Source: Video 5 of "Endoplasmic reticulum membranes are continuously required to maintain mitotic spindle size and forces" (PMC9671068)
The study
The authors microinject proteins into living syncytial Drosophila embryos, in which many nuclei divide in a shared cytoplasm, to ask whether endoplasmic reticulum (ER) membranes matter for the mitotic spindle once it has formed.

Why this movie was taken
It tests a tool meant to disturb the ER acutely. cytATL is the cytosolic domain of atlastin, an ER membrane fusion protein, used as a dominant-negative. Two embryos are shown side by side. Both were first injected with UbcH10 C114S (40 mg/ml), which blocks anaphase onset and so arrests nuclei in metaphase; after about 5 min they received a second injection, buffer (left, control) or cytATL (right, 60 mg/ml). Labels appear in later frames. Green: ERsp-EYFP–KDEL, an ER marker. Red: H2B–mRFP1, chromosomes. The spindle is not labelled. Spinning-disk confocal, 2 frames per min; the printed clock (min:s) counts from the UbcH10 C114S injection, 00:00 to 14:30. Scale bars 10 µm. Whether frames are projections or single planes is not stated.

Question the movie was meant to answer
Does adding cytATL alter the ER in metaphase-arrested embryos compared with buffer, and if so, how and where?

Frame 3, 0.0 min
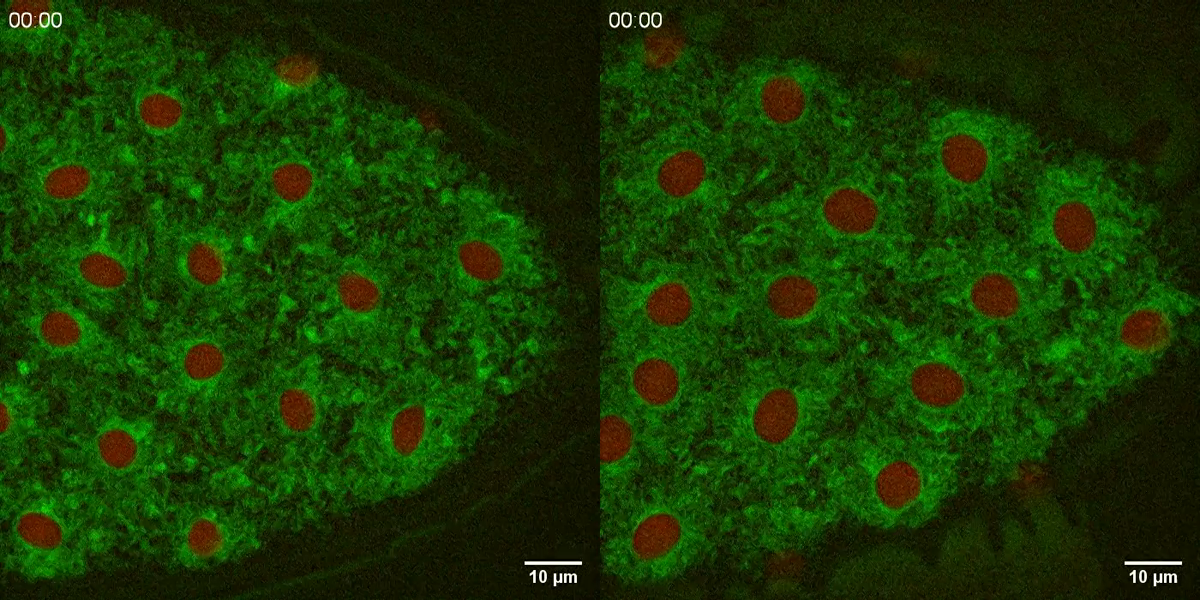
These are two syncytial *Drosophila* embryos, whose nuclei share one cytoplasm and divide nearly in step without cells forming between them. Their ER is a continuous membrane system joined to the nuclear envelope. From other work, ER gathers around the spindle and its poles in mitosis [PMC4331435]. Atlastin maintains ER connections by pairing across membranes and fusing them. Soluble cytATL should bind endogenous atlastin unproductively and block that fusion, leaving ongoing fission and tubule detachment unopposed; in frog egg extract, such a fragment takes apart even an ER network that has already formed [PMC5021524]. UbcH10 C114S disables the E2 that works with the APC/C, so securin and cyclin B should persist and hold nuclei in metaphase while the ER is challenged.

For now both embryos are in interphase or at most very early prophase, and the arrest has not yet taken hold. H2B fills smooth, rounded nuclei without visible condensed chromosomes. The KDEL marker lies outside them, as expected for a protein inside the ER lumen, so it outlines the nuclei without showing whether their envelopes are sealed. ER is modestly enriched around each nucleus and spreads between nuclei as an irregular mesh with brighter patches. Nuclei in the cytATL-designated embryo are about 40% larger in cross-section, perhaps from cycle timing, embryo-to-embryo variation or focal plane, a baseline difference that precedes the second injection.

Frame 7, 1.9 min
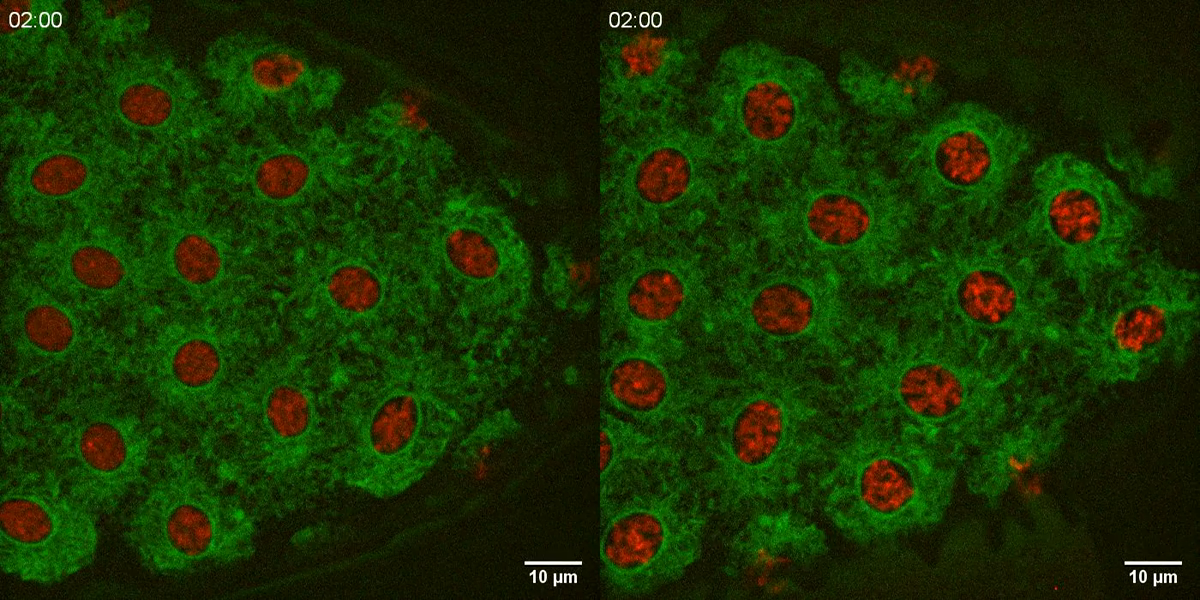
Both embryos are entering prophase, with the cytATL-designated one roughly half a minute ahead, a timing offset that precedes the second injection. Nuclei first swell, in control from about 34 to 44 µm² in cross-section and in the cytATL-designated embryo from about 49 to 56, probably by continued import before condensation takes over. Because control nuclei condense without ever reaching the other embryo's starting size, half a minute of timing does not explain the size difference. In the leading embryo, H2B gathers into a few bright foci, probably heterochromatin, then resolves into thick condensing chromosomes, while most control nuclei are only becoming grainy. In both embryos, nuclei at the curved margin tend to lead, consistent with the Cdk1-driven mitotic waves known from other work. UbcH10 C114S would not be expected to stop this, since its block comes later, at anaphase onset.

The ER is reorganising as well: bright patches between nuclei fade, the mesh looks finer, and KDEL-marked membrane concentrates in a rim and halo around each nucleus. At the margin, these halos become separate lobes, probably as cortical buds form over each nucleus. KDEL stays outside the nuclei, but a lumenal marker would do so whether or not the envelopes had become permeable.

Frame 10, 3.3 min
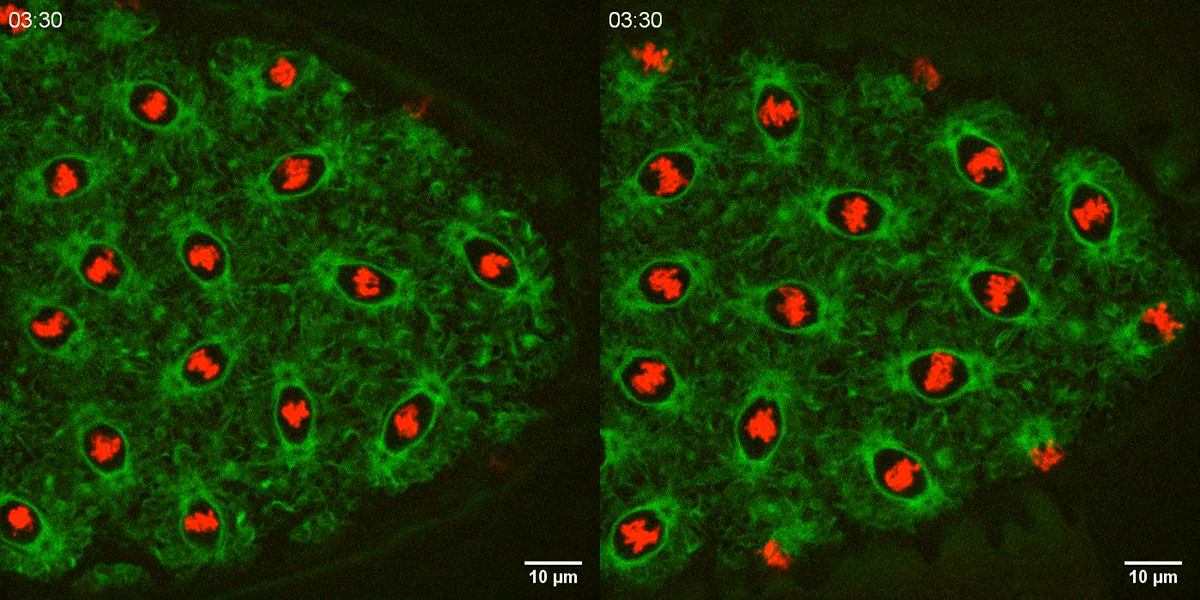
Both embryos pass from prophase into prometaphase, and their ER is being rebuilt around forming spindles. H2B-marked chromosomes compact and draw into ragged central clusters, many lying across the long axis of the clearing. The cytATL-designated embryo leads, but control nearly catches up by 3:30.

As the chromosomes gather, round perinuclear rims become lemon-shaped envelopes, and KDEL-marked ER shifts from diffuse halos into that rim and two polar caps with radiating strands. Small dark spots inside some caps are probably centrosomes. Astral microtubules probably hold ER there: in other fly embryo work, polar build-up of an ER protein needs them but is largely independent of dynein [PMC6932760]. The elongating clear zone probably holds the unlabelled spindle, whose outward push could stretch the envelope. Between nuclei, the ER thins into separate-looking strands in both embryos, so this is normal mitotic remodelling before any second injection.

The lumenal KDEL marker cannot show when the envelopes open. In other fly embryo work, tubulin rushes into the nuclear space just as ER begins to collect at the poles [PMC4331435], so these envelopes are probably already permeable although the membrane rim persists.

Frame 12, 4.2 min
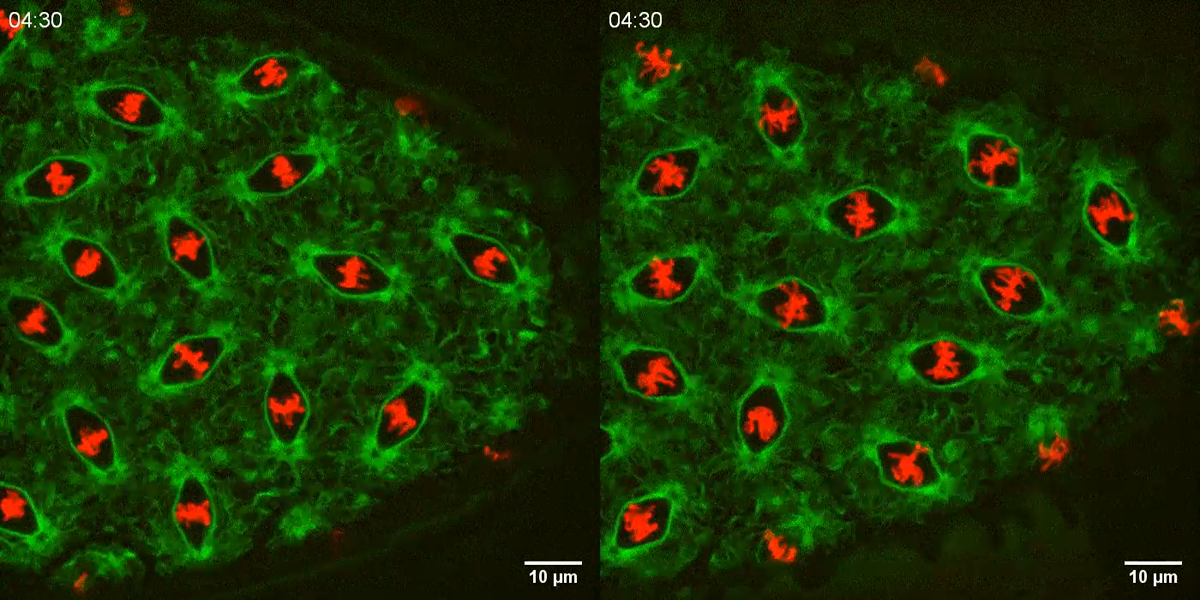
Both embryos are in late prometaphase and their spindles are still assembling, so this is the last baseline before the second injection. Control changes more: its clear zones lengthen and narrow, mostly by 4:00, turning rounded lemons into pointed spindle shapes. Probably the unlabelled spindle is pushing its poles apart and stretching the flexible ER envelope. The cytATL-designated embryo, already elongated, changes shape less, so control has largely made up its delay.

KDEL-marked membrane becomes more compact at the poles, where small dark spots, probably centrosomes, sit within the caps, while a thin rim persists along the spindle flanks. The smoother texture between nuclei at 4:30 appears in both embryos and may be partly image processing, so it is not evidence of ER breakdown.

H2B shows chromosomes drawn toward the midzone, but with arms splayed poleward, especially in the cytATL-designated embryo; tight plates have not formed. No sister chromatids separate, but the arrest is not yet tested.

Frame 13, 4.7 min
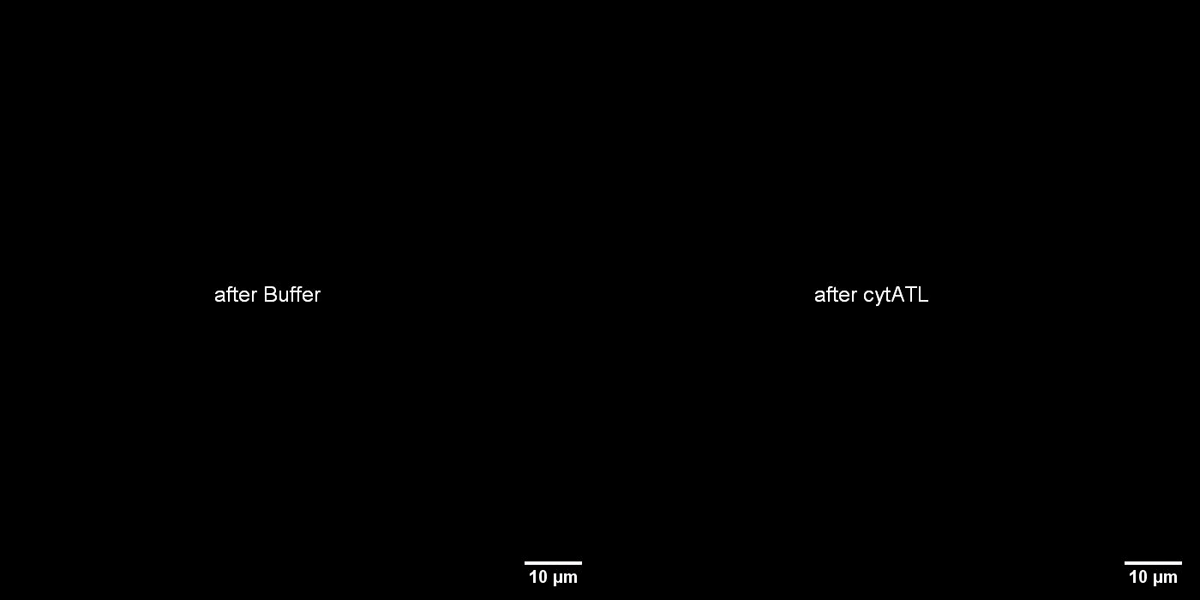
The embryos are not imaged here: the blank panels mark the second injection, buffer into control and cytATL into the other, so nothing can be said about what the ER or chromosomes did across the gap. The last view, at 4:30, remains the baseline, with both embryos holding a KDEL-marked rim around each spindle region, polar ER caps and chromosomes not yet in tight plates.

From here, each embryo is best compared with its own baseline as well as with the other, because the cytATL embryo already had broader clear zones and more splayed chromosomes. Buffer controls for the puncture and added volume, though not for adding a concentrated protein. If cytATL blocks fusion, ER that depends on constant reconnection should probably change first, and perhaps unevenly as the protein spreads from the injection site. Chromosomes staying unseparated in both embryos would support the UbcH10 C114S arrest.

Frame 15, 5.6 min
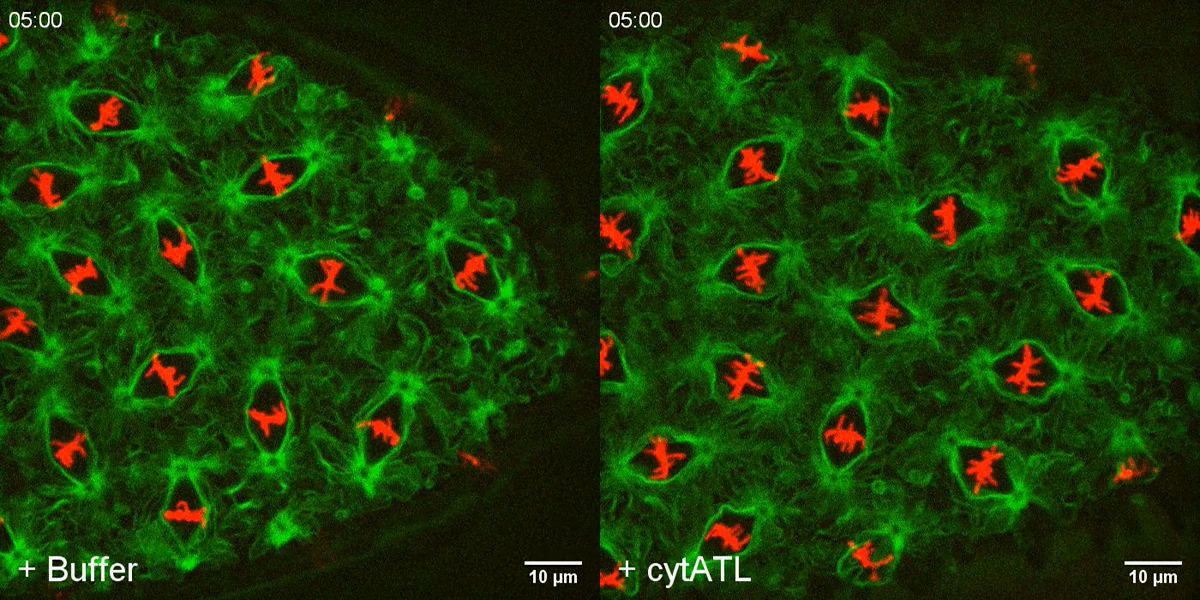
Just after the second injection, the ER in both embryos keeps its mitotic layout, so cytATL has not caused wholesale collapse. By the printed clock, only about 30 s separates this view from the last baseline, leaving the protein little time to spread and compete with endogenous atlastin. A continuous-looking KDEL-marked rim still surrounds each spindle region in both embryos, with more than one layer along some control flanks.

The strands radiating from the poles and lying between spindles look longer and crisper than at 4:30, and the KDEL signal rises by about a tenth, in both embryos. Both fields were also reframed during the injection, so a new focal plane is the likelier cause than either injected solution. Control caps are brighter and more compact around small dark spots, probably centrosomes, whereas many cytATL poles fan out into finer strands; the embryos' earlier differences could explain that. Curled strands and small rings between spindles occur in both embryos, so they are not evidence of cytATL-induced fragmentation. This state, with its strands intact, is the fairest baseline for what cytATL does next.

H2B shows chromosomes gathered near the spindle midzone, many with arms splayed toward the poles, and no separated sister sets. The nuclei are therefore still before anaphase, consistent with the arrest but too early to prove it.

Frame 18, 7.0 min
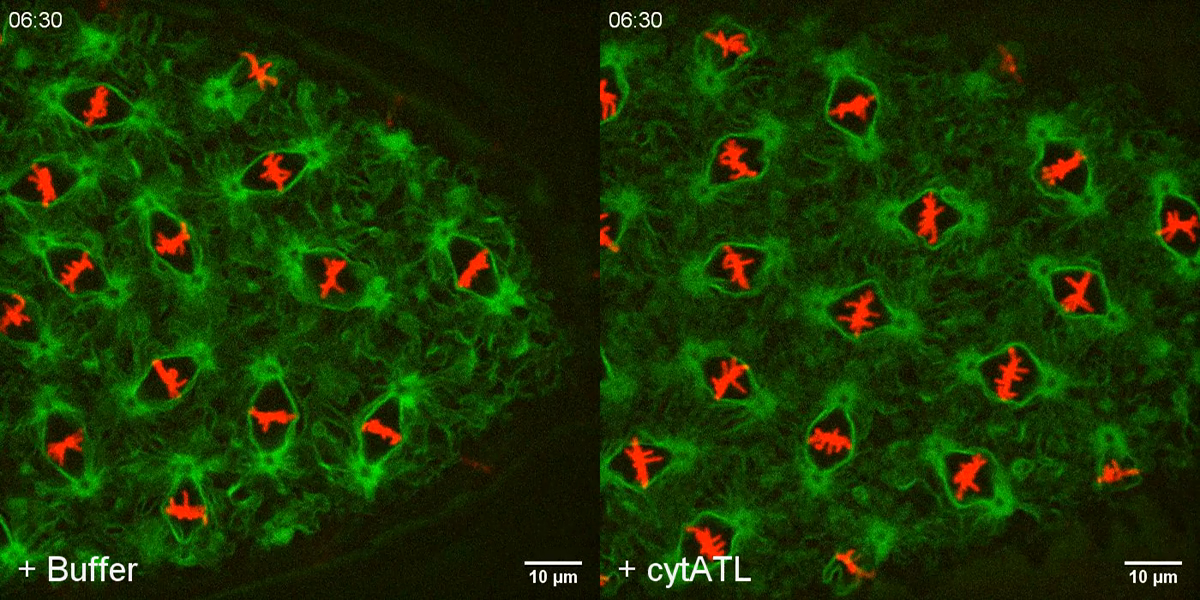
The ER begins to differ between the embryos, mostly away from the spindle envelope, and it does so within about 90 s of the first view after injection. In the cytATL embryo, KDEL-marked strands that fanned from the poles shorten and blur, leaving rounder, hazy collars around small dark spots, probably centrosomes, while the membrane between spindles becomes fainter and less distinctly stranded. By 6:30 bright strands cover about a third of the cytoplasmic area they covered at 5:00, against roughly three-quarters in control, which keeps bright polar caps with radiating, curled strands. Blocked fusion could produce this if detached tubules are not rejoined. Bleaching affects both embryos and cannot account for the difference, though focus may contribute, and a lumenal marker cannot prove fragmentation. ER is still held at the cytATL poles, probably by astral microtubules.

The envelope persists around cytATL spindles, though it looks like a thinner, often single line. Clear zones shorten slightly and become more diamond-shaped in both embryos, so that early change is probably spindles settling into the arrest.

H2B shows plates tightening in both embryos, each thinning by about a sixth, although many cytATL plates still have splayed arms and look less flat. No sister sets separate in either embryo, strengthening the case for arrest.

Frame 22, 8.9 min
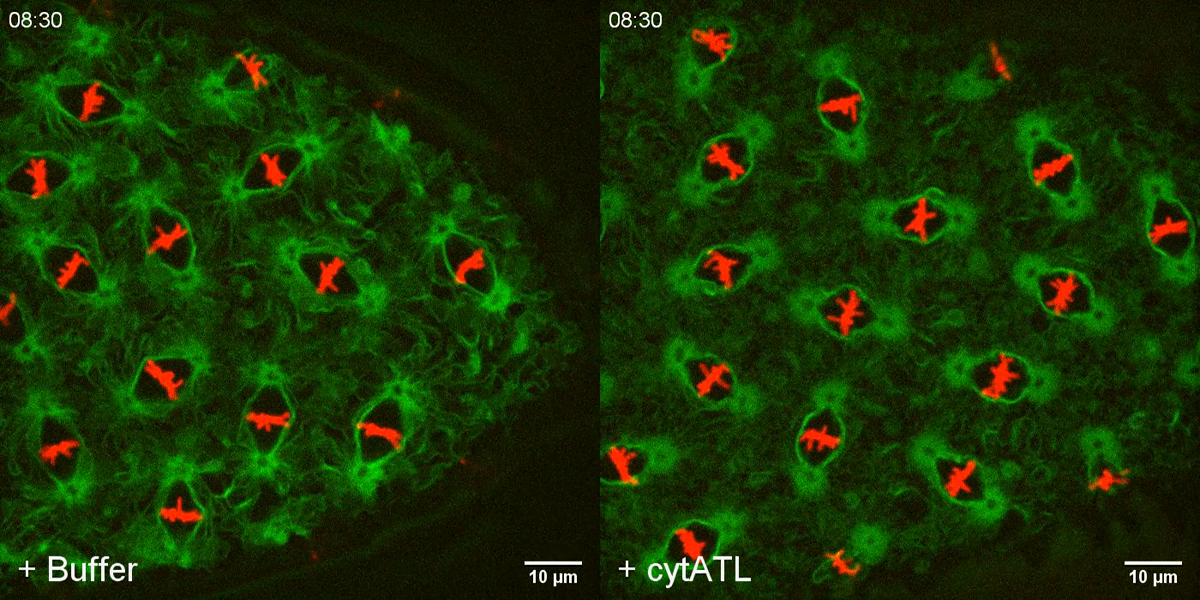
In the cytATL embryo, the ER is sorting into two persistent domains: a rim around each spindle and a compact polar collar. KDEL-marked collars become rounder and more sharply set off around small dark centres, probably centrosomes. Few strands linking poles to the surrounding cytoplasm remain; the rest of that space is fine-grained haze with some short curved pieces. Control keeps long strands radiating from its poles. The cytATL collars hold their brightness while the cytoplasm around them dims by more than a quarter, so bleaching alone cannot explain the pattern: ER is becoming relatively concentrated at the poles. Probably tubules that break are no longer rejoined, and the pieces are held or collected along astral microtubules. That need not mean dynein, since polar ER in other fly embryo work is largely independent of it [PMC6932760]. The lumenal marker cannot prove that continuity is lost.

The rim persists as a thin line, so this membrane is either less fusion-dependent or slower to respond. It is moving, however: cytATL clear zones lose nearly a fifth of their area between 6:30 and 8:30, becoming shorter and rounder, while control zones do not shrink. The unlabelled spindle may be shortening, or membrane may be closing in on it.

H2B still shows unseparated midzone chromosomes in both embryos, some cytATL arms remaining splayed, so the arrest holds and mitotic exit does not explain the ER difference.

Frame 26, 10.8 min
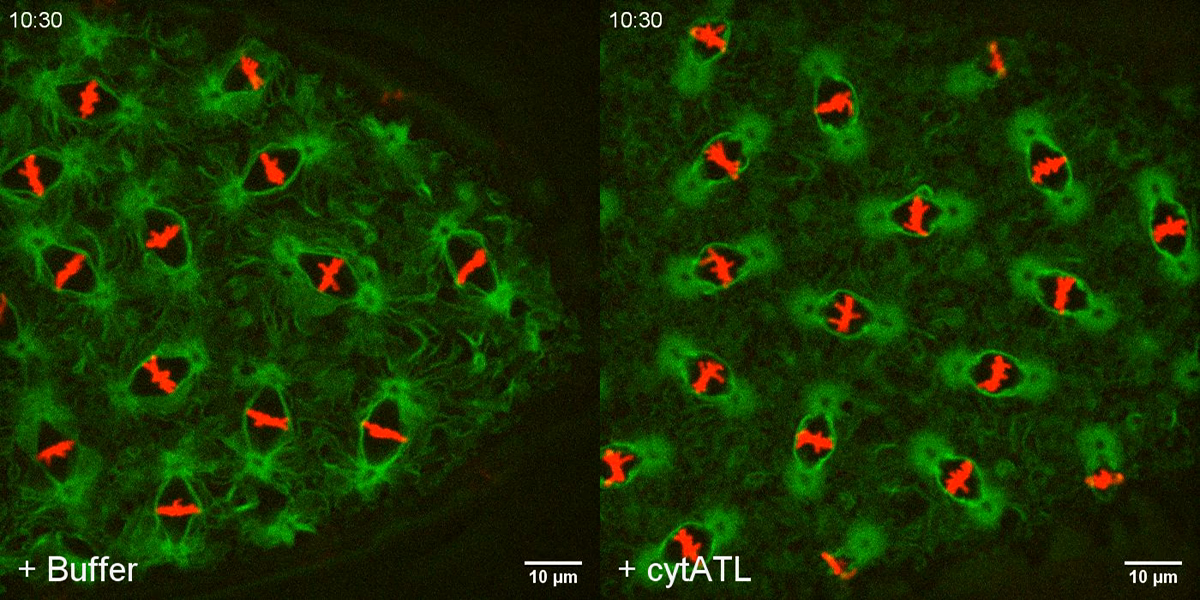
The cytATL embryo is settling into a two-part ER layout, but membrane is still shifting toward the spindle ends. Strand loss has largely levelled off: the few curved strands left between spindles only become somewhat fewer and fainter against a fine haze. The rounded polar collars around dark centres, probably centrosomes, instead brighten by about a tenth while control poles dim, and the membrane front on the chromosome side of each pole moves about half a micrometre closer to the plate. Clear zones lose another sixth of their area, against about 6% in control. ER is therefore probably still accumulating around the spindle ends, although the lumenal marker reports where the membrane is and not how it got there. Control holds its pattern, with strands radiating from the poles and long, bundled-looking ones toward the embryo margin. Arrest for this long therefore does not by itself dismantle the strands, which favours cytATL as the cause. Probably the free ER network needs continual fusion, whereas membrane at the poles and around the spindle is held by microtubules or turns over more slowly. Lumenal KDEL still cannot distinguish severed tubules from very fine connected ones.

H2B shows chromosomes staying at the midzone in both embryos, without sister separation, and plates thin by about a tenth in both. cytATL spindle regions keep two opposed poles, so losing peripheral strands has not visibly collapsed them.

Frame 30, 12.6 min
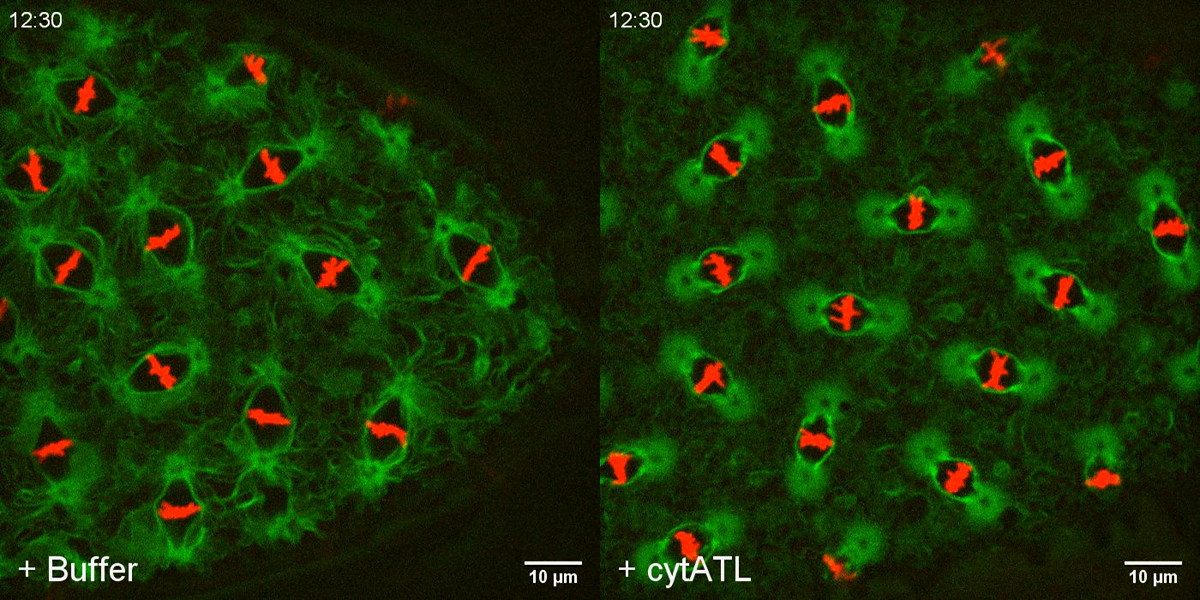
Both embryos are approaching a steady state, with different ER layouts, though cytATL clear zones are still shrinking slowly. In the cytATL embryo, KDEL-marked membrane remains in round polar collars around dark centres, and few curved strands or small rings persist in the haze between spindles. The clear zones lose about another tenth of their area while the outer edges of the collars stay put and their dark centres stay about as far apart. The membrane is therefore advancing on the chromosome side of each centrosome, rather than the whole pole moving inward. The unlabelled spindle body may be drawing back from its centrosomes and leaving room for it: in a companion movie of this study with labelled tubulin, cytATL spindle bodies shorten by about a quarter, more than in buffer, between centrosomes that hardly move.

Control ER is stable in pattern but not static, and its clear zones do not shrink here. Strands at its poles shift and curl yet keep radiating, and along one spindle an outer envelope layer bows away from the inner rim. Such turnover without loss of the strands is what ongoing fusion would allow, probably through endogenous atlastin.

H2B shows chromosomes shifting shape slightly at the midzone, with no sister separation in either embryo. The arrest therefore holds, and cytATL spindle regions remain bipolar despite the altered ER.

